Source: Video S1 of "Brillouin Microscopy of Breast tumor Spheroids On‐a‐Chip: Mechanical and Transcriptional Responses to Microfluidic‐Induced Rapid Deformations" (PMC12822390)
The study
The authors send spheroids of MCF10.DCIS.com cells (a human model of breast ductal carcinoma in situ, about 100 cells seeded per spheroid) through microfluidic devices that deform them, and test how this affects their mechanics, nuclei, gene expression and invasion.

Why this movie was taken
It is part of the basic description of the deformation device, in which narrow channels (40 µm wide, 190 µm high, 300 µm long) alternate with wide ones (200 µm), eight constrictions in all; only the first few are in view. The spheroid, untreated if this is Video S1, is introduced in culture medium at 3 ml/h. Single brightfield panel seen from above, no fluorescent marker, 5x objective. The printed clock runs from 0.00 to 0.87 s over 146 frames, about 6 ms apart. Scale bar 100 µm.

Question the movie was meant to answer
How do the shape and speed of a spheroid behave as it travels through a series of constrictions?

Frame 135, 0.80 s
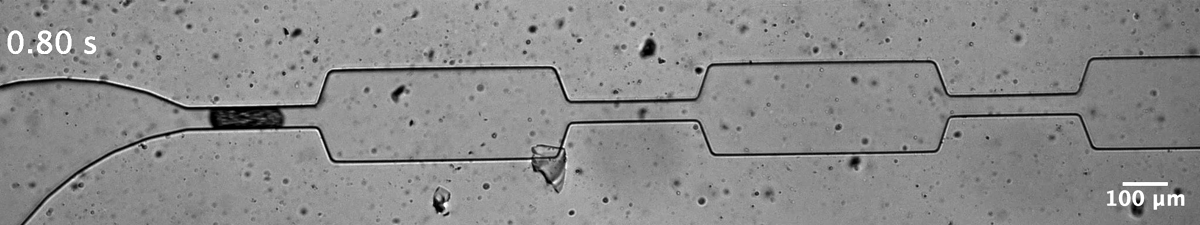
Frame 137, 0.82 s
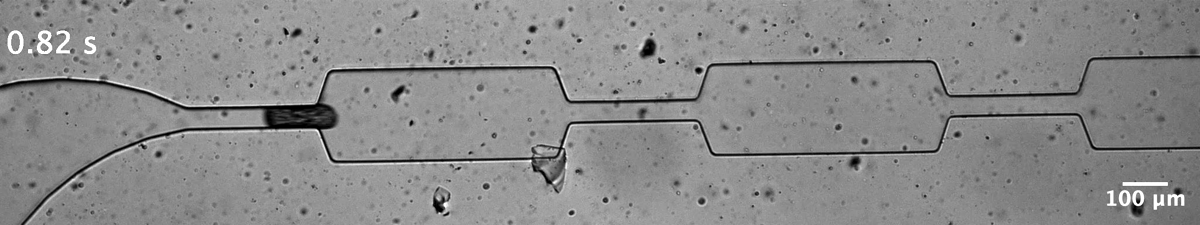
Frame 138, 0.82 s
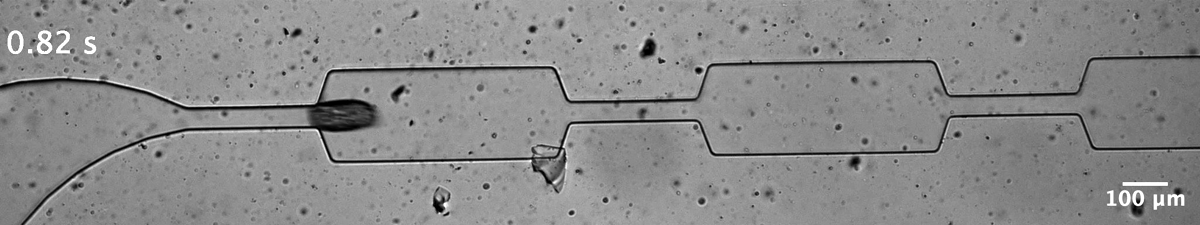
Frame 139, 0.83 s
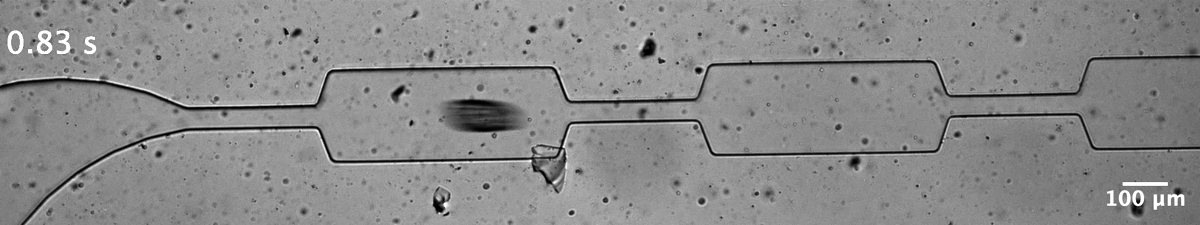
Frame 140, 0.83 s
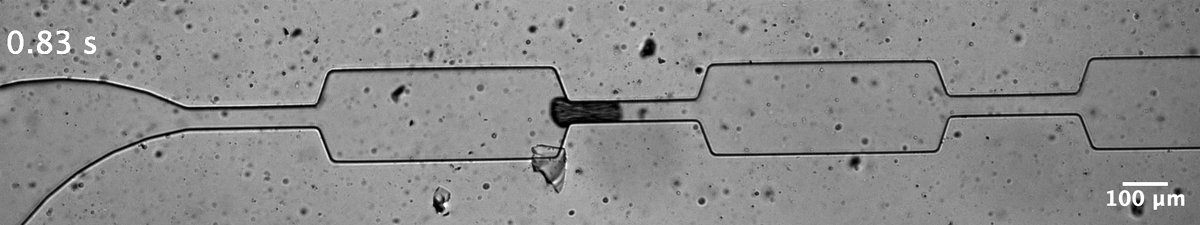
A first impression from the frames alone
A plug of nearly the same width and length slides through later constrictions at more than twice the speed. Seen: once fully inside the first constriction the plug is about 40 µm wide and 160 µm long, and its front moves at about 8-11 mm/s. With nearly the same squeezed shape it advances at roughly 25 mm/s through the second and third. Retained elongation explains easy entry, but not directly why an already fully squeezed plug should slide faster. Inference: wall friction may depend on history. The long jam could squeeze out the lubricating film or allow contact to strengthen, while later entries trap fresh medium. Lower lateral stress after softening, a changed hidden height or released stored pressure are alternatives.

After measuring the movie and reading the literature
Squeezed tumour balls slide faster after first channel
In three movies, tumour-cell balls already squeezed inside a narrow channel moved faster in later, equally narrow channels than in the first, and one ball that jammed again at the third channel then slid more slowly than in the second; why is not known.

The test the claim needs, comparing a plug fully inside each channel at the same position, cannot be run for the later channels in the main movie: it has no such frame pair in C2 or C3. The reader's 25 mm/s there includes entry. The tests of cause (pressure, plug height, wall film, set holding times) cannot be run on any of these films.

What is seen: a ball of tumour cells wedges at the first slot for about 0.8 s and then moves quickly through the next ones. Enclosed in the first slot it slides at 8-9 mm/s. In the second and third the averages are 26-28 mm/s, and end blur in two fully enclosed frames suggests 35-50 mm/s (inferred).

The strict comparison works in two other movies. In s003 the enclosed plug moves 2.3-2.6 times faster in C2 than in C1. It then lands broadside at C3, jams for about 0.85 s, and slides at about 0.6 of its C2 speed. In s004 one C3 interval is 1.45 times C1. So a later channel is faster in 3 of 3 spheroids, strictly tested in 2; slowing after a second jam is 1 of 1.

Some results go against a simple jam-memory reading. After the second jam the s003 plug was still 1.3-1.5 times faster than in C1. The s004 ratio is about the same although its jam lasted only 0.06 s. The re-jammed plug had rotated and was 6% shorter. One s004 C3 step, with the tail still outside, was no faster than C1.

Channel widths differ by 1-3%, in both directions. Chamber speed, a check on flow, is equal to 2% in s004 and within 3% in the main movie, though two of the main values start at a channel exit; s003 gives no clean check.

The cause is untested. Less squeezing on re-entry (minor axis 45 px before, about 35 px in the chambers) fits slightly better than a drained film, and unseen height or orientation remains possible.

The paper already plots mean velocity rising from about 1.3 to 13.5 to 22 mm/s at constant aspect ratio (Fig. S3) and credits shape adaptation, but its first value includes the jam. What is left as new is narrow: the same-position comparison in two spheroids and one slower slide after a re-jam. The nearest other paper opened shows single cells creeping in and then moving fast in one constriction.

Deciding test: stop and restart a plug inside a slot after set holds at known pressure, at 1000 frames per second or more. Film loss predicts slower restarts after longer holds; relaxing wall pressure predicts faster ones.

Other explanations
Retained narrowing, lower lateral stress (about 35%). For: partial spring-back, the paper's 'shape adaptation', slower slide after the broadside jam. Against: wall stress was not measured.
Film or contact history, the first reader's preference (about 25%). For: slow slides follow jams in s003; plugs speed up along each channel. Against: jam time, entry speed and imposed narrowing change together; s004 does not follow jam time; an anti-adhesion coating is described for the cycling devices.
Hidden height, orientation or bypass flow (about 20%). For: spheroids fill about half the channel height, s003 tumbles, and its plug is shorter in C3. Against: main and s003 keep in-plane size from C1 to C2.
Pressure or flow change (about 12%). For: Methods mention bursts of flow; pressure and any spheroids downstream are unseen. Against: s004 chamber steps equal (84.9, 83.6, 84.6); main 139, 135, 138, though two of these three start at or in a channel exit. s003 gives no clean check: 117, 104, 110, 111 and 77 px/frame, all mixed with entry or exit.
Width or sampling artefact (about 8%). For: main and s004 C2 are undersampled. Against: s003 resolves two C2 and four C3 intervals; widths differ by 1-3%.

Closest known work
Nearest: PMC12822390 (source, opened): same device, mean velocity rising C1 to C3. Left as new: the comparison at the same position once fully inside (2 spheroids) and the slower slide after a second jam (1 spheroid). PMC6255798 (opened in passages): HeLa cells creep in, then move fast inside one constriction; no later constriction. PMC6592940 (opened in passages): most microgels clog at the first of several constrictions; no sliding speed in the passages read. PMC13303521 (opened in passages): red cell recovery depends on holding time and on flow with wall contact; not sliding speed. PMC10045894, PMC6190329 and PMC10366299: listing only. That lubricated soft bodies have speed- and history-dependent drag is established knowledge, not checked here against a paper.

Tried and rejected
Claim that the contrast grows with jam time: dropped, since s004 C3 gives 1.45 after a 0.06 s jam and s003 C3 1.3-1.5 after 0.85 s. Claim that later channels are never wider: true in main, not in s003. Claim that flow is unchanged in all movies: clean only in s004. Visible gap between plug and wall in C2/C3: half-widths 17.0, 16.5 and 17.0 px, below what 2.27 µm/px can resolve; one side is less dark near the wall in C2/C3, but shading and blur differ. Repeated frames: none in 130-146. Simple progressive softening alone: does not predict the slower C3 slide in s003. Two last searches were refused, quota used.

